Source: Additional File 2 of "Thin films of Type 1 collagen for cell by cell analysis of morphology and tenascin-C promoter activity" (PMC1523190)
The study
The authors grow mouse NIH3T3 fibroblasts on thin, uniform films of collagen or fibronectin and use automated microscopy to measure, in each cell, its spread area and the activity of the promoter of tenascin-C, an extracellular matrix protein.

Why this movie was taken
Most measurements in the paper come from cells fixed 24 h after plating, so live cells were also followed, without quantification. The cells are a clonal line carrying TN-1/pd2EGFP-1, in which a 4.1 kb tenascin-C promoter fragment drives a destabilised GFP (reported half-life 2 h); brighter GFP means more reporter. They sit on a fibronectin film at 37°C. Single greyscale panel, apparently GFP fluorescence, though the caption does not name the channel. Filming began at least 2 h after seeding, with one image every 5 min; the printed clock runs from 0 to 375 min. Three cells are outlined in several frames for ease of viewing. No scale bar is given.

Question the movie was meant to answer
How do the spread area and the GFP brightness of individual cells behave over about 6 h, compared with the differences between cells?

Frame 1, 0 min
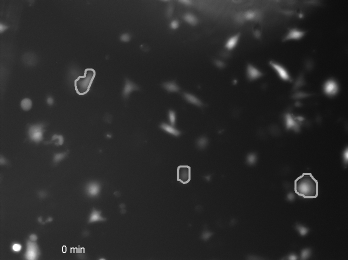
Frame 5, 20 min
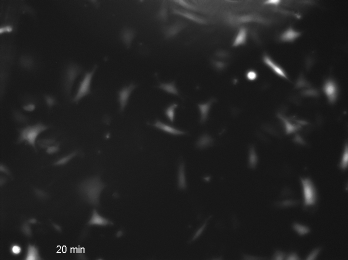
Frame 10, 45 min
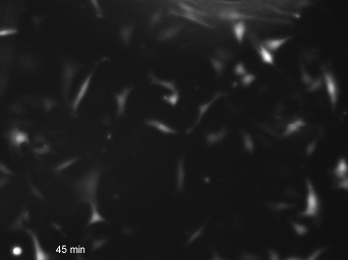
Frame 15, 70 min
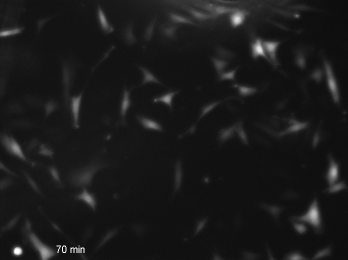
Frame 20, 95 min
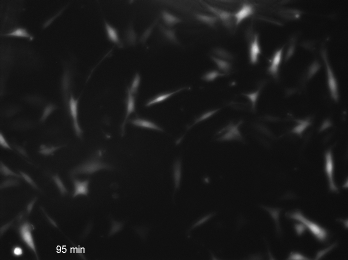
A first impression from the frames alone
Population-wide pulse of reporter: GFP rises to about 225-250 min, then falls at close to the decay rate. Seen in frames: cells of very different brightness become brighter by the middle of the movie and dim together by the end; the notes estimate a near doubling and then a fall by more than half. Established: a 2 h half-life makes GFP lag behind promoter activity. Inference: promoter output probably peaked before the GFP peak and then dropped, as in a shared transient after plating on fibronectin or after serum exposure. This would matter for a 24 h endpoint, which would miss the pulse. Bleaching, focus and cells entering the field are alternatives.

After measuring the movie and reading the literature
Tenascin reporter brightens then halves in nearly all cells
In this one movie, most tracked fibroblasts carrying a fluorescent tenascin-C reporter brightened (23 of 27) until about 3.6 hours on the clock and then all 30 that could be compared dimmed to about half, keeping their bright-to-dim order; whether this is a natural pulse or an effect of filming is untested.

The cause cannot be tested here. There is one movie, no constitutive colour, no dark control, no bleaching curve and no RNA measurement. What can be established is the signal itself.

The fibroblasts in this field do brighten and dim largely together. Between 100 and 220 min, 23 of 27 matched cells rose (median x1.51); between 220 and 350 min, none of 30 rose (median x0.54). Integrated signal agrees: 17 of 21 up, then 0 of 23. The field total rises 1.48-fold to about 220 min and falls to 52% of its peak. The late half-life is 2.1 h, matching the reporter's stated 2 h. Unsaturated cells behave alike. Synchrony is incomplete: 11 of 16 long tracks peak between 185 and 245 min, and three peak much earlier.

Cells keep their order (rank correlations 0.89 and 0.94), so a shared change is laid over lasting individual levels. That supports the authors' claim about persistent differences but qualifies their view that a 24 h snapshot represents any time after spreading. They say only that each cell's fluorescence changes; none of the six figures plots time.

The rise is unlikely to be lamp drift, since a large bright body and a small speck do not rise with the cells, though focus improves slightly. During the fall, stationary objects lose 0.06 to 0.38 log2 units per hour against about 0.5 in cells. Bleaching therefore may contribute; the references are few and dim.

Taken at face value, falling at the full degradation rate means that production nearly stopped by 275 min, or dropped to 20-30% if bleaching at 0.17/h is allowed. Persisting mRNA should soften a promoter switch, so so rapid a stop hints at a general loss of synthesis (inference). Yet the evidence for cell stress is weak. Cells are slower at the end than around the peak (15 of 22, p=0.005), and one cell apparently dies. But slowing follows the loss of production, the end is not clearly slower than the start (p=0.11, 0.085), slowing does not predict dimming (n=17, p=0.73), brighter cells do not dim faster, and no wave of rounding occurs.

I give about 35% to loss of synthesis from filming or chamber conditions, 30% to a promoter pulse after plating, 25% to mainly bleaching or lamp decline, and 10% to focus and other optical causes. A neighbouring field exposed only at the start, 215 and 370 min would separate light effects from time since plating.

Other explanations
1. Programmed promoter pulse after plating or serum (first reader; about 30%). For: the large bright body at lower left (nearly saturated) loses about 7% and one speck stays at 606-679 while cells rise, so the rise is not lamp drift; the fall has the reporter half-life; the field is shared; the stress markers are weak. Against: needs promoter activity and mRNA to be lost together within about an hour; 24 h cells on fibronectin are the brightest population in Fig 4A, though no common scale links them to the movie. Filming began at least 2 h after seeding, so time since plating and time since illumination are confounded.
2. Mainly photobleaching or lamp decline in the fall (about 25%). For: a static round body falls 0.24-0.30 log2/h and debris specks 0.33-0.38; medium background falls early. Against: two stationary specks fall only 0.06-0.09 log2/h; constant-dose bleaching alone cannot turn a rise into a fall at 215 min. References are few (3 in the 230-370 min window, median -0.24) and dim; bleaching of GFP itself is unmeasured. A compact round body at left, perhaps a living cell, falls as fast as spread cells (0.49-0.53).
3. Focus, camera offset, drift or cell turnover as main cause (about 10%). Background jumps are mainly additive (slopes 0.96-1.03; 61/62 is 0.89 but frame 61 carries outlines). Normalised sharpness rises 0.21 to 0.27 early, so focus may add to the rise; it stays near 0.26 during the fall. Same cells followed; quadrants agree.

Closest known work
Nearest opened: PMC1523190, the source. Same cells and movie; it reports lasting between-cell differences and changes in each cell. New here: the measured shared timing (23/27 up, then 30/30 down) and the late 2.1 h half-life. My rank correlations support its between-cell claim; the shared shift qualifies 'any time after spreading'.
PMC8718804 (opened): blue light changes motility in PC3-GFP cells (raised at moderate, lowered at high intensity) and oxidative-stress gene expression at 1-6 h. Differs: other cell line, measured light, no tenascin-C reporter; in it, 6 h at high intensity is the baseline and slowing grows by 12-24 h.
PMC3528736 (opened): riboflavin and pyridoxal in DMEM speed EGFP bleaching; no promoter reporter.
PMC545601 (opened): GFP-fusion fluorescence falls after cycloheximide and gives half-life; same logic, imposed block.
PMC4018493 (opened by keyword): Rho-actin/MRTF-SRF transcription 30 min after serum in fibroblasts; makes a transient plausible; passages returned did not mention tenascin-C.
PMC10620154 (abstract only): imaging light prolongs mitosis.
No tenascin-C reporter pulse after plating was found. Later live-GFP work from the same laboratory is recalled from memory, was not found by this search, and could already contain it.

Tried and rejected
Offset steps as cause: mainly additive. Cell entry or exit: same-cell tracks show the effect. Saturation: rise and fall remain in unsaturated tracks. Regional focus: quadrants agree. A flat track in the a check plot begins when the clock gains a third digit and is probably the timestamp; excluded in checks. Speck slopes of +1.18, -1.69 and -0.86 log2/h were mis-tracked or noisy and not used. The late rounded cell first looked like mitosis; zoomed frames fit death better. My first report used slowing as support for cell stress; the added tests mostly did not support that, so its probability was cut from 45-50% to 35%. A check crashed after its first results; the rest was rerun in a check.

